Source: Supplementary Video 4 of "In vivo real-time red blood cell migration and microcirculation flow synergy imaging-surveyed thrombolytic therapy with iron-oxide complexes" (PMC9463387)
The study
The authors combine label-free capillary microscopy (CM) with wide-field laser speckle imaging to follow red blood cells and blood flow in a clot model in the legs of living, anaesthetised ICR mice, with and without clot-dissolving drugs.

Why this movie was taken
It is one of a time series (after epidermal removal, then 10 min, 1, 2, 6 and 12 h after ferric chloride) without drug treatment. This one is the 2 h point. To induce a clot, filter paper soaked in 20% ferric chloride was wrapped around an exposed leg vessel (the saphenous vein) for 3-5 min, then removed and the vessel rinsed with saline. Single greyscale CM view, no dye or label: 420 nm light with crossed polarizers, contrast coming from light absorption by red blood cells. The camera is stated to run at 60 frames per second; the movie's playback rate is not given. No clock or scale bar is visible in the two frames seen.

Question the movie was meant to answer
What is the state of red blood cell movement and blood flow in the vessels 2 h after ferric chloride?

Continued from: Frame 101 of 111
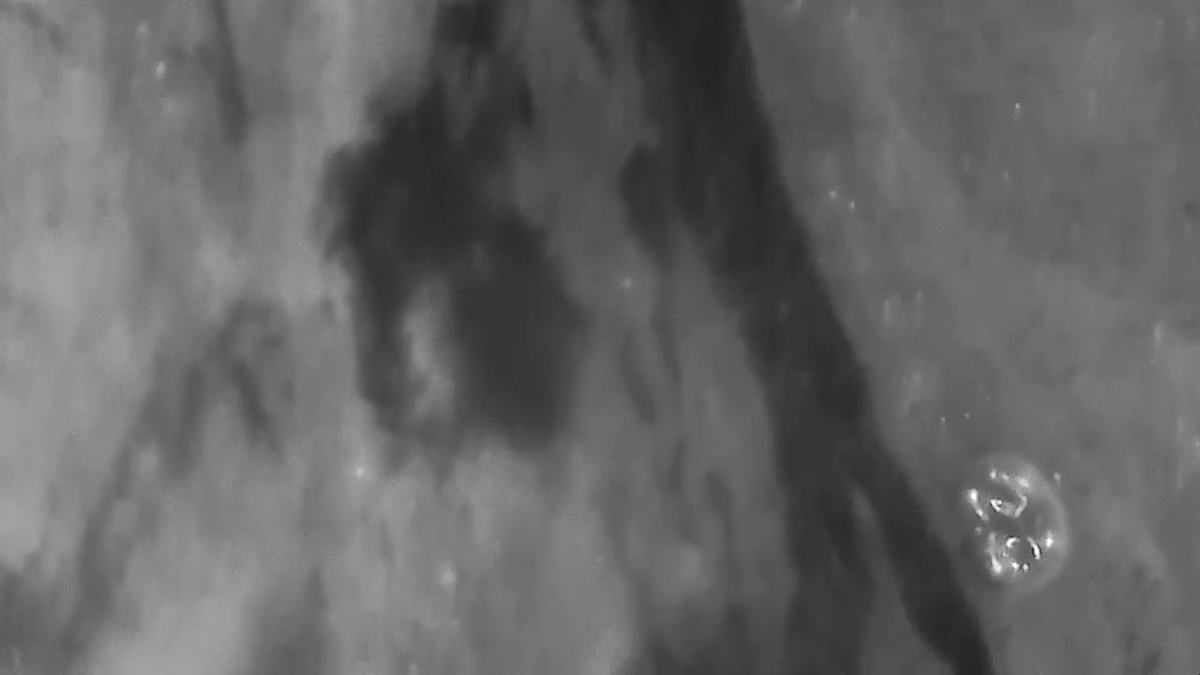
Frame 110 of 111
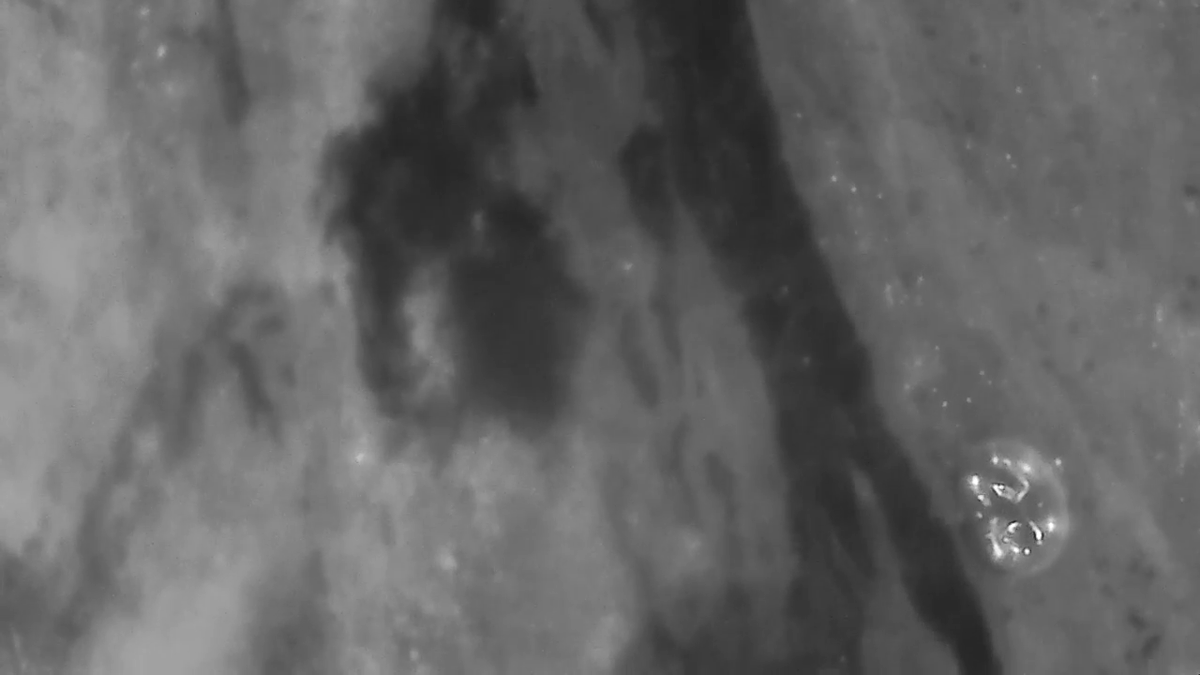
The leg tissue finishes its movement from fork toward trunk, with a last small step at frame 104, and lies nearly still from about 106. Against this rest, something over the red cell mass moves independently for the first time. A bright speck, faint at frame 105 and brightest at 107, travels from the mass's edge facing the large vessel to the junction between its lobes. There it fades by 110 beside a small pale spot that was already present and does not move, while the mass's outline and pale centre stay put.

If the speck lies inside the mass, it could be a plasma gap or white cell passing between packed red cells, which would mean some fluid still moves there. It is sharper than the surrounding blood and its brightness flickers from frame to frame, however, so a reflective particle drifting in surface fluid seems more likely. No red cell clumps follow it.

In the large vessel, mottling returns with rest, but neither a gap, a clump nor fainter texture advances past the fork or stump. The mass still looks like clotted or leaked blood, while the large vessel's flow remains unresolved.

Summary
Haemoglobin absorption shows where red cells are packed, but not whether they move. Normally, intact endothelium keeps blood fluid and veins drain red cells from converging branches. In other studies, ferric chloride strips the endothelium and exposes blood to the wall beneath, activating platelets and coagulation (PMC4116643).

Here the large vessel, probably a vein, stayed densely filled with red cells throughout. Beside it, an irregular red cell mass kept its ragged edge and paler centre from frame 1 to 110, consistent with clotted or leaked blood.

Nearly all the motion was the tissue moving as a whole. It travelled from trunk toward fork until about frame 34, back until 76, out again until 91, then back, in uneven quick steps (16, 26, 41, 49, 58, 61, 67–69, 84–85, 88 and 101). No regular rhythm links them, so breathing, muscle twitches or shifting of the leg under the microscope cannot be told apart. The field also shifts widely in the study's other movies checked. It was nearly still at frames 28–34, 51–56 and 106–111. Over the mass, only a bright speck moved independently, at frames 105–110. At 60 frames per second, without skipped frames, everything spans about 1.9 s.

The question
The movie answers partly. In the mass, red cells did not visibly circulate: its lobes and pale centre held their arrangement while the tissue moved both ways and while it lay still. Blood there is probably static, whether clotted or leaked. The thin vessel's red cell column neither advanced nor retreated where it could be followed.

In the large vessel, no gap or clump moved relative to the fork or side-branch stump. During the rests, even faint texture moving more than about a twentieth of the vessel's width per frame should have shown, and none did. This argues against fast, visibly textured flow. However, the same vessel type in the pre-injury movie also shows no travelling texture, so its absence cannot separate stasis from slow flow or uniform dense flow. One short movie cannot prove that ferric chloride caused this state.

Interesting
1. The red cell mass lies beside a vessel that keeps its outline, and narrow winding strands seem to join it (clear at frames 23–42). A closely matching mass appears in the same study's 1 h and 6 h movies, so it probably persists for hours. Before ferric chloride, a sharply outlined coiled vessel lies beside a similar large vessel. The mass may therefore be such a coil clotted or ruptured, though the match of sites is uncertain. Histology for endothelium, fibrin and red cells outside vessels, with sham-exposed legs, would test this.

2. In the 1 h movie the large vessel has a paler stretch beside the stump, at about 0.8 of the brightness of nearby tissue, whereas here that stretch is evenly dark, at about 0.5. Red cells may have refilled it, or lodged there as clot, or depth and surface fluid may have changed; confidence is low. Intravenous fluorescent dextran with depth-resolved imaging would show whether plasma passes there, and whether the thin vessel's abrupt end and the stump are blocked.

3. A bright speck crosses the mass at frames 105–110 and fades beside a fixed pale spot. A surface particle seems likelier than a white cell or plasma gap, so evidence for remaining fluid movement is weak. Rinsing the surface, labelling white cells and filming longer, with tissue motion subtracted and breathing recorded, could decide.

